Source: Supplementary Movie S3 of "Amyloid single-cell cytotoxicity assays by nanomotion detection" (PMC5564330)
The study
The authors attach a few living human dopaminergic neuroblastoma cells (M17 line) to an atomic force microscope cantilever, record its fluctuations as a readout of cell activity, and test how the cells respond to different forms of extracellular alpha-synuclein.

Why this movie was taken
It is the optical record accompanying a nanomotion experiment with the alpha-synuclein crude mixture (oligomers and mature fibrils), given as two half doses about 1 h apart. Single panel, label-free phase contrast, 40x objective, 37 °C; no fluorescent marker. The dark triangular structure is the poly-L-lysine-coated cantilever; typically 3-5 cells are attached near its tip. The methods state one optical image every 20 s, but no clock or scale bar is visible in the two frames seen, and many file frames are repeats. It is unsure which part of the experiment the movie covers and whether an injection falls within it; the treatment is inferred from the text citing this movie.

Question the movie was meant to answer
Do the shape, position and visible movements of the cells on the cantilever change in the experiment with the crude mixture, and if so how and when?

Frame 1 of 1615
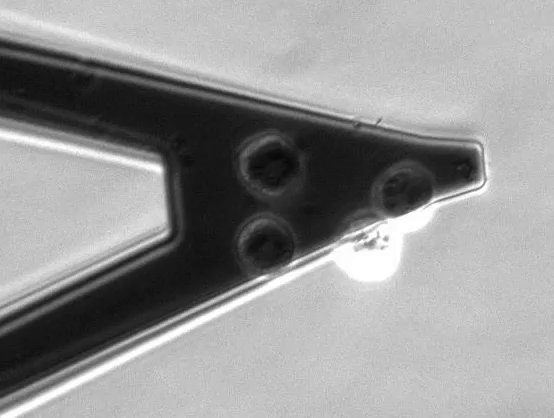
Four M17 neuroblastoma cells are riding on the cantilever as living loads. Two sit side by side near the fork, one lies close to the tip with a sliver projecting past the edge, and the fourth hangs largely over that edge. Poly-L-lysine, which is positively charged, holds their negatively charged surfaces. In living cells generally, ATP-driven actomyosin contraction, cytoskeletal remodelling, organelle transport and membrane movement exert small forces, and these are the likely sources of the fluctuations that the lever sums across its cells.

The experiment asks how alpha-synuclein oligomers and fibrils alter that activity. In other work, oligomers can disturb membranes and calcium balance, while fibrils bind the cell surface and can be internalised. Visible shape changes may or may not accompany a change in nanomotion.

At this point all four cells are compact and rounded, with no neurites or broad lamellae. This fits cells recently detached and held by the coating, with cortical tension outweighing spreading, so roundness alone does not indicate toxicity. The overhanging cell is thick and strongly refractile, with dark granular material near its attachment that could be organelles or surface debris. Its glare and the opaque lever hide most internal detail. No obvious blebs or collapse are visible, but one frame cannot establish viability, movement or whether the protein is present.

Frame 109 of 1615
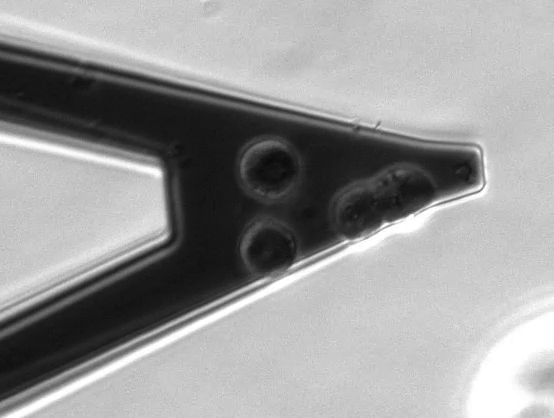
The overhanging cell is drawing itself onto the cantilever and settling against the tip cell. Most of its body hung free at the start. It came inward quickly at first, then more gradually, and now only a thin rim projects past the edge. The tip cell's overhang has shrunk too, and the two now press together along a broad contact, their outlines partly merging.

Growing contact with poly-L-lysine probably pulls the membrane inward, with cortical actomyosin and cell-cell adhesion helping. Passive rolling or flow could explain the fast first step, but the slow continuation with changing shape fits adhesion and remodelling better. Dark granules are now visible over the lever in both cells, so they probably belong to the cells rather than the edge.

The two cells near the fork stay round and almost in place. No cell visibly blebs, collapses or detaches. The large out-of-focus object that has appeared off the lever may be a floating cell or a bubble, and does not mark an injection by itself.

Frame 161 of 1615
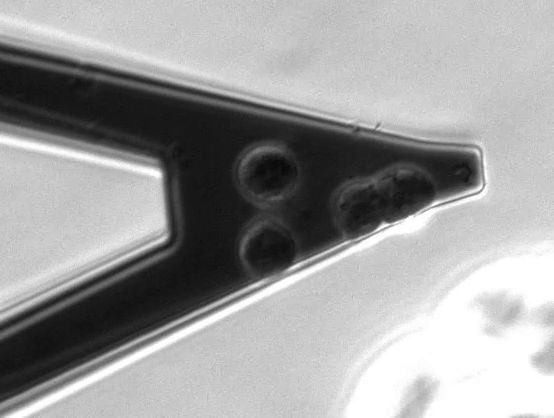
The former overhanging cell is finishing its move onto the cantilever. The last of its bright rim past the edge has nearly gone, while the tip cell keeps a small cap over the side. Progress is now slow, as expected if adhesion to poly-L-lysine is approaching a balance with cortical tension. A clearer cleft separates these two cells, so they remain distinct neighbours with a tight contact rather than fusing. Their dark granules keep rearranging, which could reflect organelle transport, cortical flow or slight cell rotation.

The two cells near the fork have edged slightly closer, narrowing the gap between them, yet both stay round. Small shape changes or rolling at their attachments could explain this. No cell shows neurites, obvious blebbing or shrinkage, so a toxic response is not visible.

The off-lever object now shows several rounded lobes with dark interiors, making an out-of-focus cell clump likelier than the bubble suggested earlier. Its shifting position still does not identify an injection.

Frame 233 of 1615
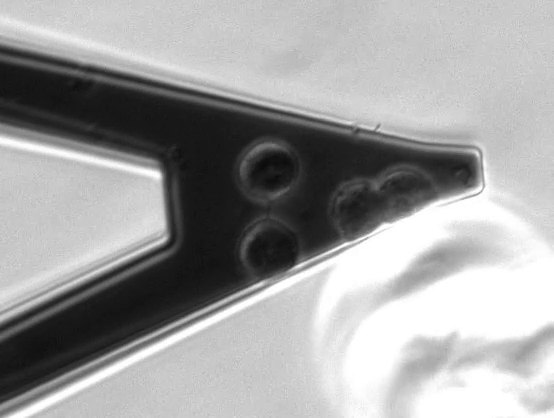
The two cells near the tip are still shifting against each other, and their paired outline now has a deeper notch between them. The former overhanging cell has moved slightly toward the fork, and its rim seemed to bulge a little past the edge again before glare covered it. The earlier note that it was finishing its move was therefore premature. Its adhesion probably remains adjustable, with cortical tension and cell-cell contact still reshaping it, although rolling would look similar.

The pair near the fork has stopped closing and now sits slightly farther apart. A faint line crosses the gap, which could be a membrane tether or filopodium, or just overlapping halos. Both cells stay round, without neurites.

The suspected cell clump rearranged abruptly, then drifted more slowly until its glare reached the lever. Passive rolling or flow is likely. It is out of focus, so contact with the lever or tip cells cannot be established, but its nearness could disturb a nanomotion recording. No cell shows clear blebbing or collapse.

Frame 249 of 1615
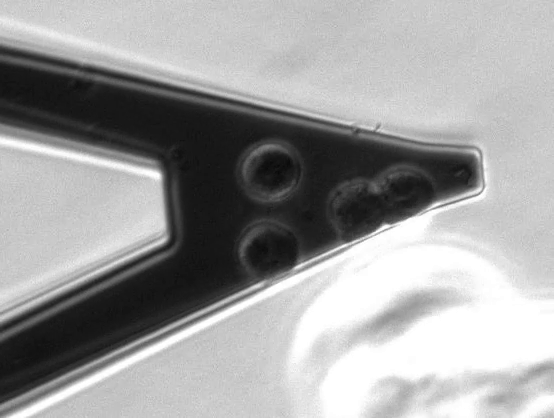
The two cells near the tip remain firmly held by the coating and by each other while the suspected clump moves away. It lingers beside them at first, then retreats from the edge and slides partly toward the fork, fastest near the end. Neither attached cell is dragged along, so any contact was probably weak or absent. Flow or passive rolling remains the likeliest cause, and nothing here identifies an injection.

As the glare withdraws, the tip cell shows a rounded outline and dark internal structure, and a small bright cap is again visible past the edge, so it still overhangs. Its apparent rounding could be slight cortical tightening, but recovered contrast explains much of it. The notch with its neighbour persists, as expected for two distinct adherent cells.

The fork pair stays round and separate, with only small shifts. The faint line across their gap is now hard to see, which weakens the case for a lasting tether. No visible blebbing, collapse or detachment points to toxicity.

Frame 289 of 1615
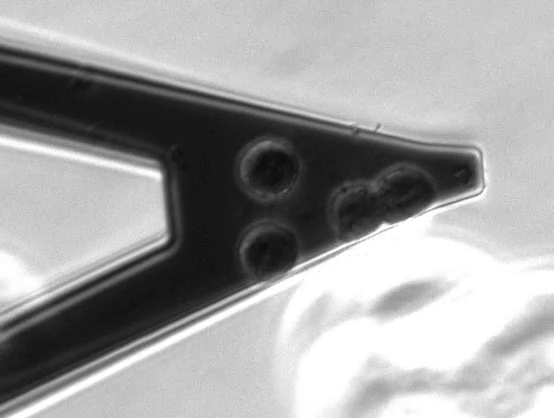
The four attached cells hold their places while the suspected clump beside them withdraws, pauses, then swings back toward the lever near the end. The previous note's retreat was therefore not a departure. While its glare is away, the tip cell shows a smooth, rounded cap past the edge that keeps nearly the same size. This looks like a stable overhang, with cortical tension keeping the unattached membrane curved, rather than a bleb, which in other cells typically grows and retracts within a minute or two.

The tip pair keeps its notch, while granules in the former overhanging cell rearrange. In the fork pair, one cell's dark interior shifts toward its centre with little change in outline, consistent with slight rotation or intracellular movement.

A second bright, out-of-focus object enters between the lever arms. Two objects moving off the lever fit flow or drifting cells, but do not identify an injection. The attached cells show no spreading, collapse or detachment.

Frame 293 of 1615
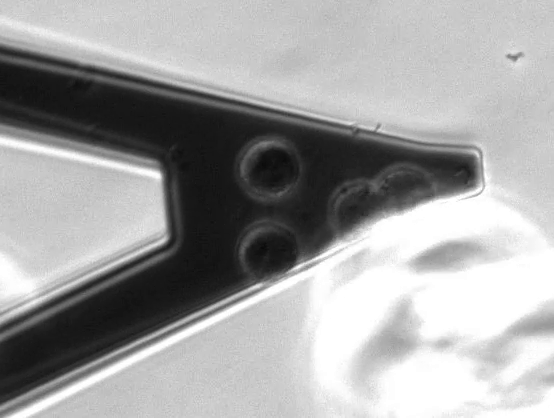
The clump outside the lever makes a quick shift toward the tip and closer to the edge, then holds still, while the four attached cells stay anchored. A single step followed by a pause fits passive displacement by flow or rolling better than crawling, since cultured cells usually migrate only micrometres in minutes. The clump's lobes keep roughly the same arrangement, so it seems to move as one cohesive body.

Its glare now covers the lower parts of both tip cells, so their apparent fading and flattening there cannot be read as shrinkage or membrane loss. Their upper outlines and the notch between them remain in place, which argues against either cell being pulled away, although contact with the clump stays possible. The fork pair is unchanged, still round and separate.

A small dark speck appears in the medium beyond the tip. It could be debris or a protein aggregate, but it does not establish an alpha-synuclein injection.

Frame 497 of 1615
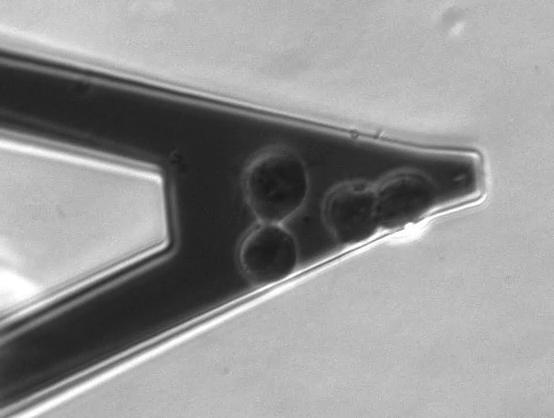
The cells near the fork have become visibly active, but the start of this change falls in a gap in the record. In one step the clump vanishes, the lever changes contrast and focus, and the fork cell farther from the edge is already broader, angular and joined to its neighbour at a narrow junction, with fine processes reaching outward. Its spreading and first contact were therefore not seen happening. A pause to exchange medium or inject protein could explain the gap, but nothing here shows which.

After the gap, remodelling can be followed directly. That cell's fine processes give way to a thicker extension, which bridges it to the nearer cell of the tip pair. The neighbour's facing side squares off as if stretched, then the bridge is withdrawn and both cells round up again. Actin-driven protrusion, adhesion and actomyosin retraction probably underlie this, since passive rolling would not explain a process that forms and withdraws. The fork junction outlasts the bridge, suggesting firmer cell-cell adhesion.

The tip pair keeps its overhang and its separate outlines. Such reversible remodelling suggests living cells, and no collapse or blebbing is visible, although the withdrawal alone cannot separate normal exploration from a response to alpha-synuclein.

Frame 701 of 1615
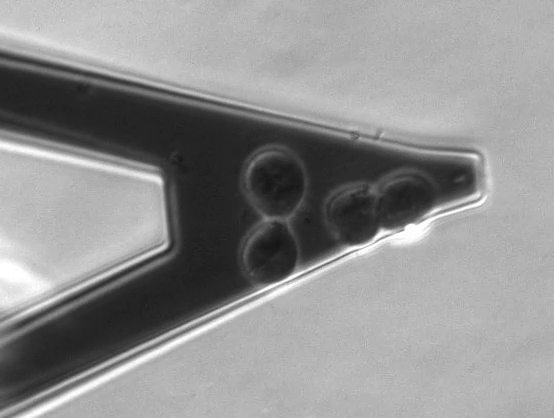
The four cells have settled into a quieter phase of small adjustments, and no new bridge forms between the two pairs. The fork cells keep their narrow junction throughout. The cell nearer the edge draws slightly closer to its partner, so the contact looks a little broader and fine lines flare from it to both cells. This supports the earlier idea of firm adhesion, probably balanced by cortical tension that keeps both bodies round.

The former overhanging cell shifts slightly toward the edge, where a bright margin gradually reappears beneath it. Its outline becomes less even and its dark granules rearrange near the notch. Slow cortical remodelling or slight rolling could both do this. The tip cell's cap stays nearly the same size, again unlike a cycling bleb.

Persistent granule movement suggests activity, but cannot prove viability. No cell spreads, collapses or detaches, so any alpha-synuclein effect remains invisible in gross shape. Small specks pass through the medium, but they do not identify an injection.

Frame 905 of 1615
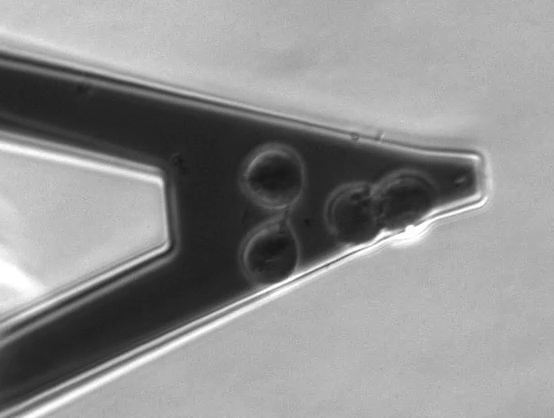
The two fork cells are pulling apart, and their compact junction is stretching into a slender connection. The gap opens gradually from about the middle of the interval. The cell farther from the edge draws back and becomes rounder, while its neighbour keeps its place and tapers toward it on the tip-facing side, where a curved strand and dark material still span the gap. This was probably a local adhesion under tension: as cortical contraction rounds the bodies, the remaining contact draws membrane, perhaps with actin, into a tether. A retraction fibre or new protrusion could look similar. The earlier suggestion of firm adhesion was too strong, since the contact is yielding.

The tip pair keeps its notch, with small granule shifts. The tip cell's overhanging cap looks slightly smaller late on, perhaps as the cell settles inward, although its glare limits that reading.

Slow separation without visible blebbing or collapse fits reversible remodelling. Weakened adhesion from alpha-synuclein remains possible, but this movie alone cannot show it.

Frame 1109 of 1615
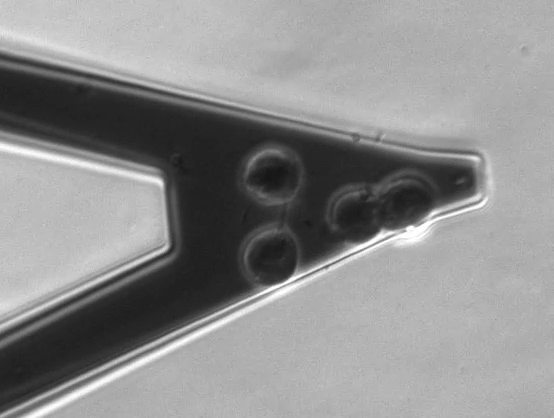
The fork cells keep separating, and the tapered end of the cell nearer the edge is being taken back into its body. That cell keeps its taper at first and becomes nearly round only from about the middle of the interval, while the strand in the widening gap thins to a faint, almost straight line. Its partner also tightens, its projected area falling by about a sixth. Cortical tension probably rounds both bodies and draws in the spare membrane, leaving a stretched tether or retraction fibre. Its thinning while the cells move apart supports this over a growing protrusion, although the line could partly be residue on the coating. The connection has not clearly broken.

The tip pair keeps its contact and notch, with granules still shifting. The former overhanging cell looks slightly more compact, and its neighbour's projecting cap has slightly less glare, so slight inward settling remains possible.

No cell visibly blebs, collapses or detaches. Rounding and loss of contact could reflect ordinary remodelling or an early stress response to alpha-synuclein, and gross shape cannot distinguish them.

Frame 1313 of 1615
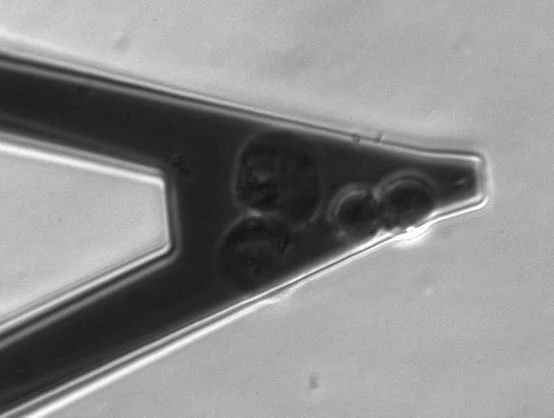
The two fork cells are swelling into broad, pale bodies, the first change here that could plausibly be toxic injury. The faint line between them is lost early. The cell farther from the edge then begins to widen, its neighbour follows, and the two meet at a neck that becomes a broad contact. The farther cell's projected area more than doubles. Both lose their bright phase halos, and their granules gather in off-centre patches within a clearer interior. Late on, granule movement in the farther cell falls close to the level of the bare lever, suggesting that its transport is failing.

Oncotic swelling, in which a cell loses control of its ions and takes in water, would explain the smooth ballooned outlines and lower contrast. Spreading on poly-L-lysine also thins cells and weakens halos, but I see no lamella, and the cell nearer the edge also bulges past the lever, where it has no coating to spread on. Swelling therefore seems likelier. Without a dye for membrane leakage, death is unproven.

The tip pair keeps its size, halos and notch, which argues against a general focus or osmotic change and suggests cell-to-cell variation. The earlier rounding may have been a prelude to this. Alpha-synuclein oligomers permeabilise lipid vesicles in other work (PMC3001441), but the cause here remains a guess.

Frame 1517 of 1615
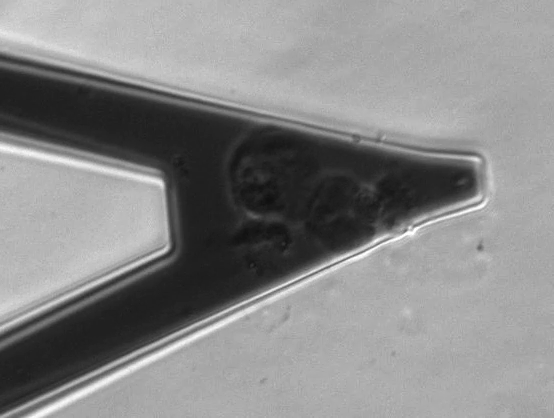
The injury has now reached all four cells, and two burst abruptly. The fork cell nearer the edge goes first: within one step its ballooned outline disappears, a pale cloud shows beyond the lever edge beside it, and a dark granular remnant is left. A swollen membrane failing and releasing soluble cytoplasm, while organelles and cytoskeleton stay stuck to the coating, would look like this. A thin film left in the medium there may be torn membrane.

The tip pair then follows. The tip cell's overhanging cap swells, probably because unattached membrane yields most easily to water entry, and the former overhanging cell then widens toward the fork and loses its halo. The cap thins gradually, then vanishes in one step as small particles appear beside it, leaving granular patches. The former overhanging cell and the remaining fork cell persist as faint, swollen bodies. The outline between them fades where they have pushed together, so local membrane failure is possible there.

The tip pair's earlier sparing was therefore a delay, and spreading now looks unlikely. Cell swelling can itself trigger membrane permeabilisation in other cells (PMC10657445). Staggered lysis fits membrane damage by alpha-synuclein oligomers, but declining culture conditions could also kill all four, and no dye confirms leakage.

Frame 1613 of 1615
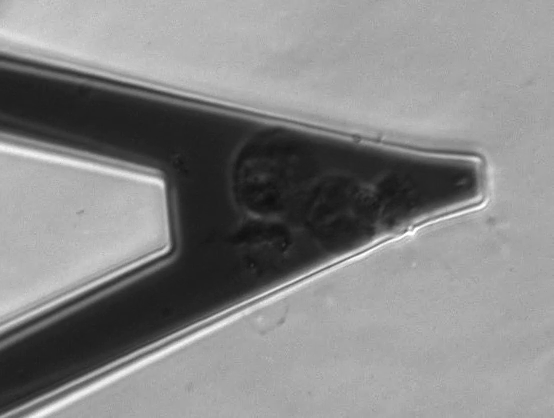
The four cells have reached a nearly static end state, as expected once ATP-driven transport and cortical contraction have stopped. Movement inside all four has fallen almost to that of the bare lever, whereas granules earlier kept rearranging in living-looking cells. The granular remnants of the fork cell nearer the edge and of the tip cell keep almost the same pattern. Poly-L-lysine probably still holds these residues of organelles and cytoskeleton in place.

The other fork cell keeps a smooth, rounded outline on the side away from the tip, perhaps drawn in very slightly, but its tip-facing border remains indistinct. The former overhanging cell persists as a faint body. Retained outlines do not show intact membranes, since permeabilised cells can remain as ghosts. Neither cell regains its halo or compact shape, so recovery is not visible.

The thin curved film beside the burst fork cell becomes clearer and could be shed membrane or debris. Overall, settling and reversible remodelling gave way late to swelling and staggered loss of structure. Alpha-synuclein toxicity is plausible, but without a dated injection or control here, the cause remains unproven.

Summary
Four M17 cells ride on the lever, held by poly-L-lysine; their cytoskeletal, organelle and membrane movements are the likely sources of the fluctuations it sums. Until about frame 233 they settled: the overhanging cell drew onto the lever and pressed against the tip cell, probably through adhesion and cortical tension. Just after frame 292 the record jumps. Beyond the gap one fork cell is already broader, bears fine processes and touches its neighbour. It then bridged to the tip pair and withdrew, by about frame 450. The fork junction held through 701, stretched into a tether by 905 and thinned by 1109 as both fork cells rounded up. From about 1180 the fork pair swelled and lost their halos, most simply read as lost ion control with water entry. The fork cell nearer the edge burst just after 1312. The tip pair swelled in turn, and the tip cell burst near 1450. By 1613 two granular remnants and two faint, swollen bodies were almost still. The gap and missing clock make durations in minutes unreliable.

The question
Yes, shape, position and movement all change, but the movie answers only partly, because it cannot date or attribute the changes to the crude mixture. Early changes were settling (frames 1-233), then, after the gap, reversible remodelling with fork-cell contact, followed by separation (295-1109). The major change came late: the fork pair more than doubled in visible area or nearly so by 1313, all four cells were affected by 1517, and internal movement had fallen almost to that of the bare lever by about 1465. The remnants stayed on the lever, although some material was shed as cells burst. This sequence fits delayed membrane injury, and alpha-synuclein is a plausible cause. The gap could be a pause for injection, but nothing shows this. In the frames sampled from the paper's other two movies, whose treatments could not be confirmed, no cell balloons or bursts, so such lysis is not inevitable on a lever. No identified untreated control is available and no dye confirms death, so declining culture conditions or phototoxicity remain possible.

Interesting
1. The fork pair swelled before the tip pair, though all shared the same bath. Cells may differ in bound protein or membrane repair, or a dying cell may harm its neighbour. The order is fairly certain, the cause is not. Labelled alpha-synuclein, calcium imaging and a leakage dye, on touching and isolated cells, could separate these.

2. The fork cells lost their junction and rounded up before swelling. This could be an early stress response, or ordinary remodelling; confidence is low with one pair. Imaging actin and adhesion proteins in many treated and untreated pairs, with the nanomotion trace aligned, would test whether separation predicts death.

3. The fork cell nearer the edge and the tip cell burst abruptly after slower swelling, while the other two kept swollen outlines, even though the farther fork cell had swelled first. The persisting cells may have leaked without tearing. In other cells swelling activates NINJ1, which permeabilises the membrane (PMC10657445), but nothing here reports it. The difference is moderately certain, since the opaque lever limits contrast. Membrane and cytosolic markers, osmotic protectants and NINJ1-deficient cells would help.

